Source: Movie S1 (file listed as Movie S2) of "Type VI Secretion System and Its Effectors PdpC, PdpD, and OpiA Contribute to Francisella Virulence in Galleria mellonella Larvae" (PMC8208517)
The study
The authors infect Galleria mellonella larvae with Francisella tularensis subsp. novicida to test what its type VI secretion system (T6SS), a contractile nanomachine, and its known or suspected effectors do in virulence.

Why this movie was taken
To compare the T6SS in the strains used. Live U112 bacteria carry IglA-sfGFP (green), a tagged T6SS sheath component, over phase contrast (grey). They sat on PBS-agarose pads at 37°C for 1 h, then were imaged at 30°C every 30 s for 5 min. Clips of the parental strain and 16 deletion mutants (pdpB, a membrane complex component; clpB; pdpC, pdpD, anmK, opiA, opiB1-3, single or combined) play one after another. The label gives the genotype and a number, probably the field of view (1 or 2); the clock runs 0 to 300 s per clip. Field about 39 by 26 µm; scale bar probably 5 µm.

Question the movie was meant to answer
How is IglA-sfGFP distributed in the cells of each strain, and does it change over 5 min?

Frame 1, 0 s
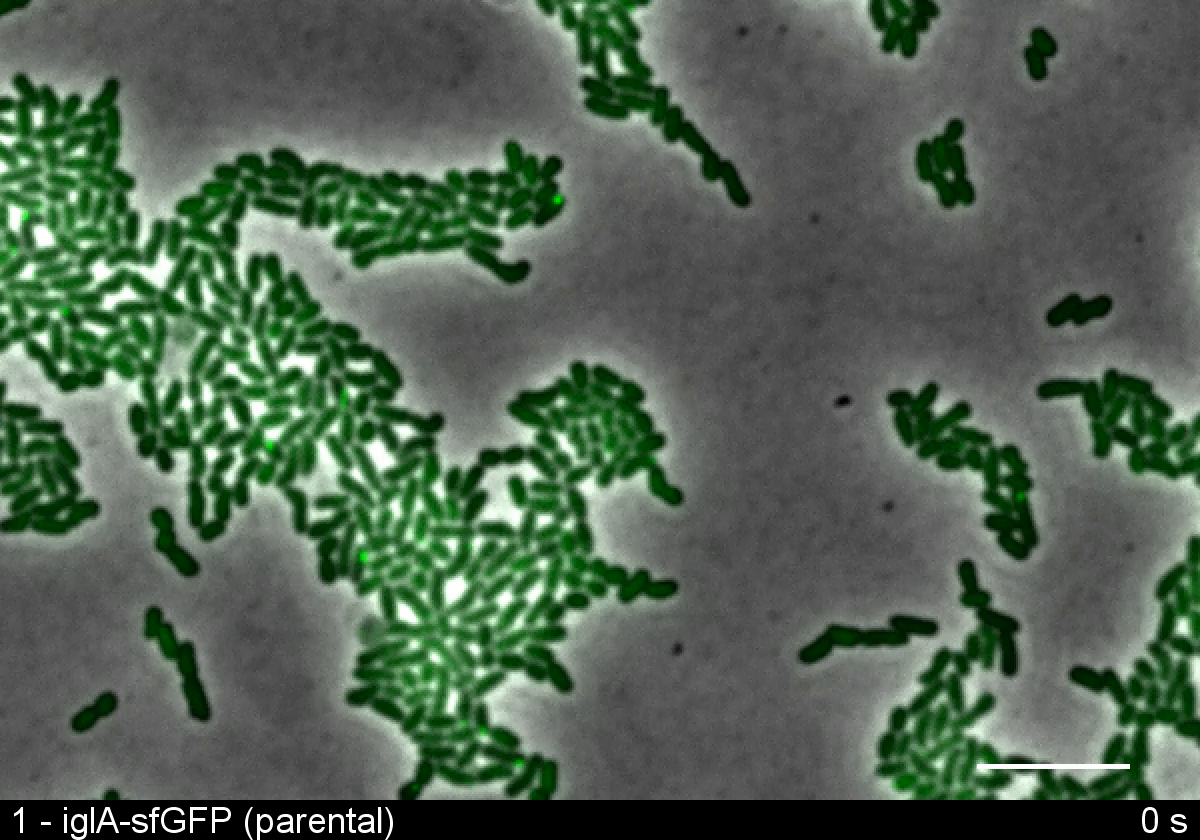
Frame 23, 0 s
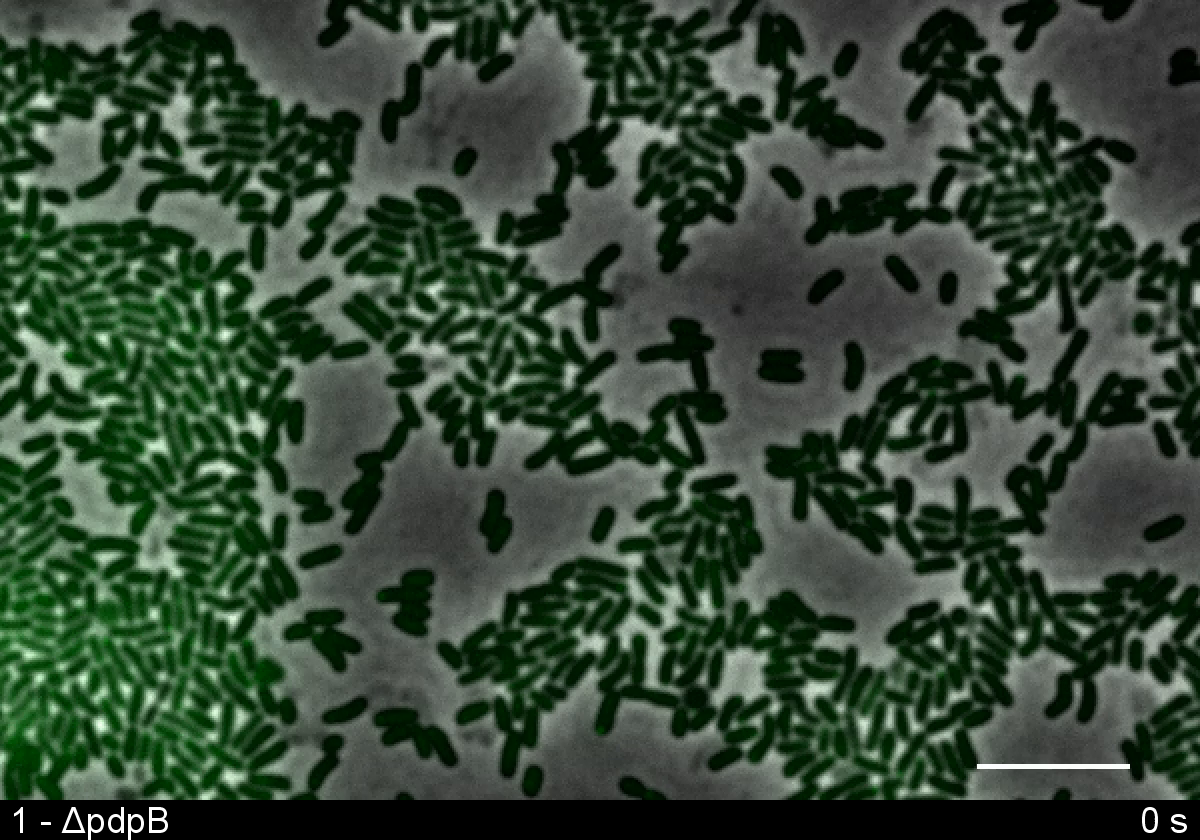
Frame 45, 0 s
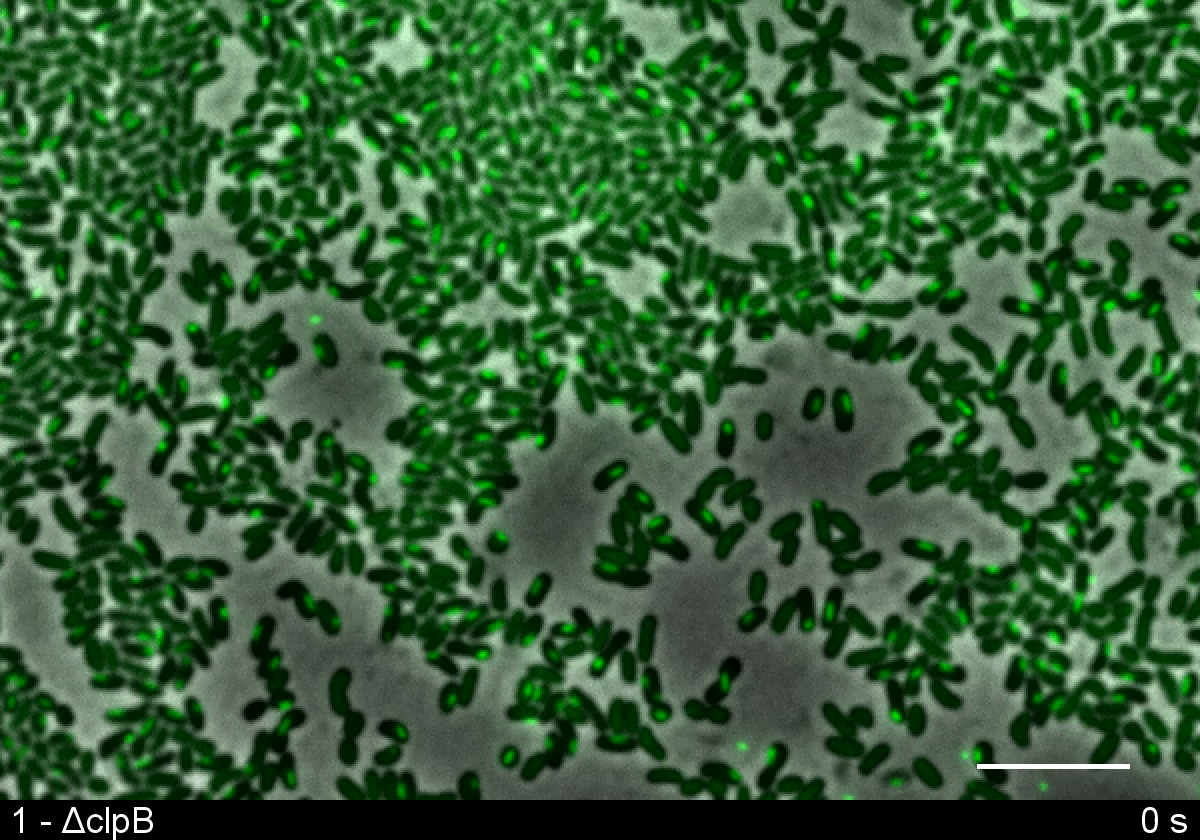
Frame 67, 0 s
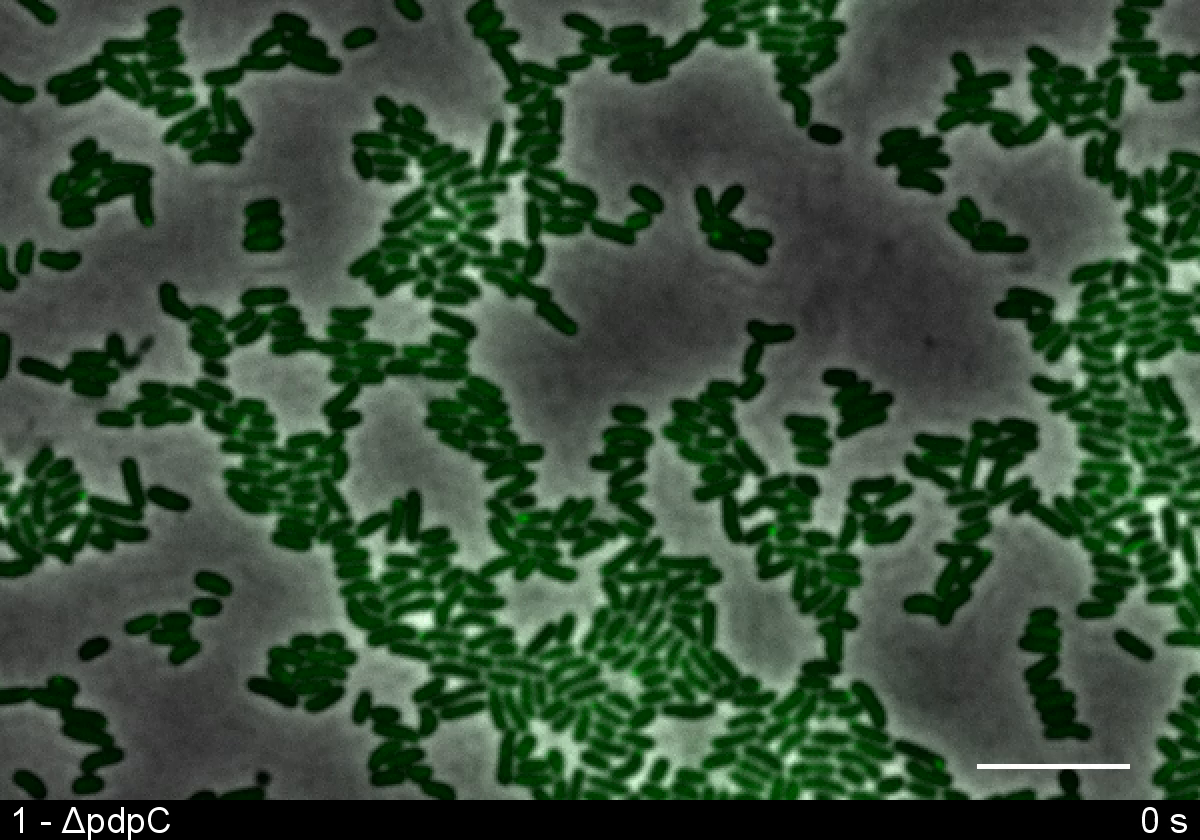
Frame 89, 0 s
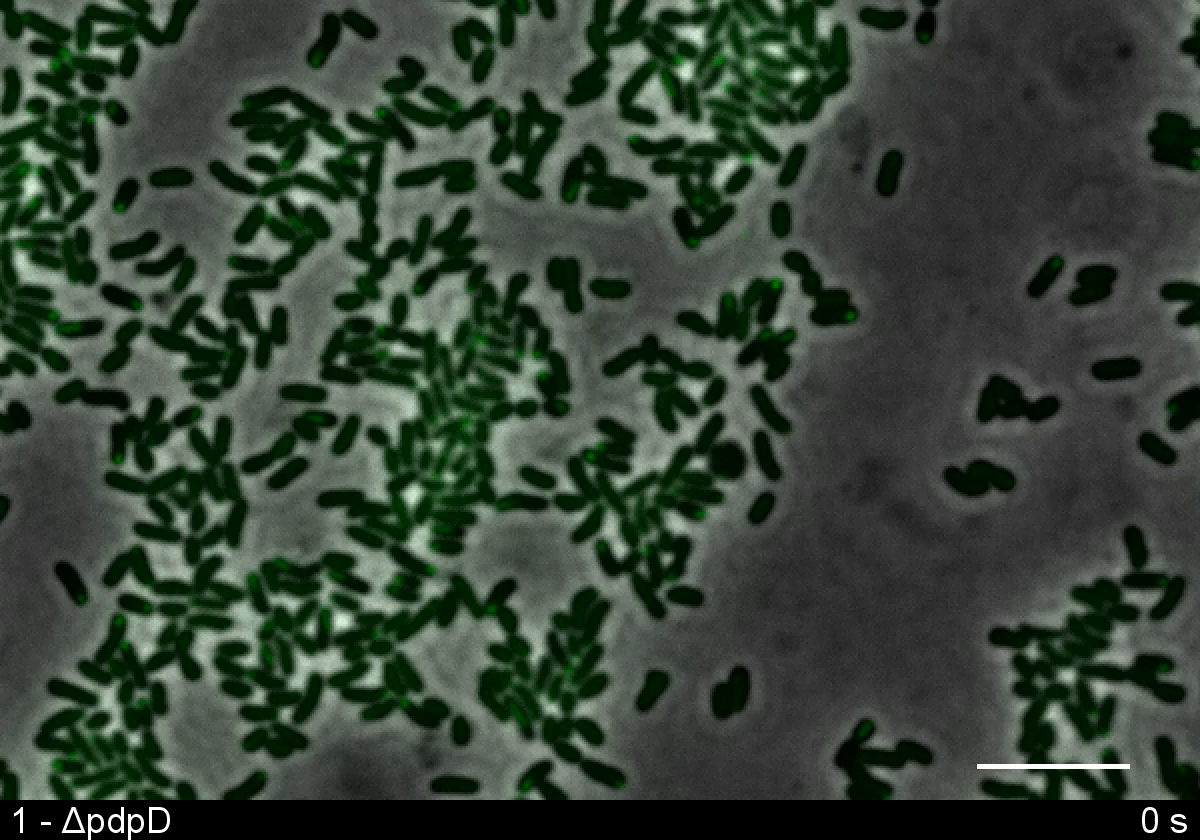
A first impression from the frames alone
One sheath drains most of a cell's soluble IglA, so subunit supply may limit a cell to one sheath at a time. An evenly glowing cell built a rod while its remaining cytoplasm dimmed by roughly 60% and its total IglA-sfGFP signal stayed about constant. This points to redistribution rather than bleaching or new synthesis. Cells in ΔopiA and ΔpdpC ΔanmK ΔopiA ΔopiB1-3 also darkened as a focus formed. If general, the free pool would set sheath number and perhaps sheath length, and disassembly would be the step that permits the next shot. The background does not address this. The depletion is measured in one cell; the limit is inference.

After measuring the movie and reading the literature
Building a sheath drains the cell's free IglA
In 199 of 218 measured Francisella cells the cytoplasm held less glowing sheath protein when a bright sheath was present than when it was not, and in about half of them at least half was missing; whether this shortage limits a cell to one sheath is not shown.

First, what is not shown. That scarce IglA limits a Francisella cell to one sheath needs experiments that vary IglA and IglB levels, which cannot be done from this movie, and the tests available did not support it.

What is shown is the exchange itself. In the parental cell picked by the first reader, signal in the far cytoplasm fell by 80%, and the whole-cell median by about half, as a rod grew from the pole and shortened; the cell's total stayed within about 7% of its start and its neighbour did not dim. A second parental cell shows a full loop in five minutes: one focus dissolves, the cytoplasm refills about fivefold, another forms at nearly the same place and the cytoplasm dims again.

Among 218 relatively isolated cells of active strains, only 10 of them parental, cytoplasm was lower when the focus was bright in 199. It was lower by more than half in 110 and higher in 17. Choosing events by absolute peak brightness, which avoids a link built into the first measure, gave 197 and 105. Quiet cells changed by 2%, and cells lacking the disassembly factor ClpB did not dim as a group. Conservation is approximate: total was within 10% in only 76 cells, rising in most others, yet 71 of those 76 still dimmed. Bleaching was small. The percentages depend on unknown display scaling. The close-up movie agrees in about 37 of 58 objects but may reuse the same recordings.

Against the supply limit: the median cell kept about half its cytoplasmic signal; focus gain did not follow the starting amount; double foci, 18 seen against 24 expected by chance, do not show exclusion. In one mutant cell a second focus grew at the opposite pole while the first shrank, with the cytoplasm still dim. In its favour, 8 of 9 two-cycle cells began the second rise after refill, though the way they were found favours that. Polar start sites, scarce spike parts or simple chance would serve as well.

The source paper counts sheaths; Figs 1 and 5 show some dark sheath-bearing cells, and the passages found do not remark on it. The nearest paper, from the same group in 2017, already reports stable fluorescence over a cycle and ClpB-dependent recycling; V. cholerae work already proposed that soluble subunits partly limit assembly speed. What is left as new is the per-cell size of the loss and refill.

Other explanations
1. BLEACHING or DEGRADATION. Against: clip means steady, neighbour steady, cytoplasm refills in 150 s. <1%.
2. FOCUS CHANGE or tilt. For: total rises >10% in 121/218. Against: 71 of the 76 cells with steady total still dim by a median 49% for the group; quiet cells do not. About 2% as main cause; likely a contributor to totals.
3. DISPLAY or compression artefact. Clipped black level can inflate percentages; it cannot dim a cell over four frames and refill another over five. <2% for the effect, likely for exact figures.
4. INITIATION-LIMITED sheath number: start sites, baseplate or spike supply set the number and depletion is a by-product. For: 821 of 851 assemblies start at poles (PMC5481754); spike proteins suggested as limiting in other species (PMC6565705); no scaling of focus gain with the pool. Not tested directly. About 50%.
5. GEOMETRY-LIMITED length: the sheath stops at the far side of the cell (PMC5511345). Rod length was not measured here. About 60% for length.
6. CHANCE: rare double foci need no limit at all; 18 seen, 24 expected.

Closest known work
NEAREST: PMC5481754 (opened), same lab and reporter. IglA-sfGFP sheaths form at poles, extend in 30-120 s, contract and dissolve in 2-3 min; mean cell fluorescence is similar before and after one cycle; ClpB is needed for disassembly. Same: conservation and recycling. Left as new: per-cell size of cytoplasmic loss and refill (passages read do not give it; its supplementary figures and movies were not opened).
PMC5511345 (opened), V. cholerae: soluble subunits may partly limit assembly speed; too few subunits give only short sheaths; length is limited by cell size. The supply idea is therefore not new.
PMC6565705 (opened), three other species: about 10^4 sheath proteins per cell; spike proteins suggested to limit number.
PMC6745524 (opened): membrane TagA-like proteins stop sheath growth across the cell.

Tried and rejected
Whole-field 20th-percentile cytoplasm without local background gave only -14% at build events (244 of 277, 88%, falling); haze from crowded cells is the likely reason, so isolated cells with local background were used. Correlation of contrast with cytoplasm (-0.91) was partly built in; redone with absolute peak (-0.89). Double-focus counting as proof of exclusion rejected: detection 34%, 18 seen versus 24 expected, several of the 18 look like merged outlines. Bigger pool, brighter sheath: not found, but no positive control was run, so weak. dclpB cannot test depletion during assembly, since most foci persist; when its total is within 10%, 4 of 4 cells dim slightly (median -29%).

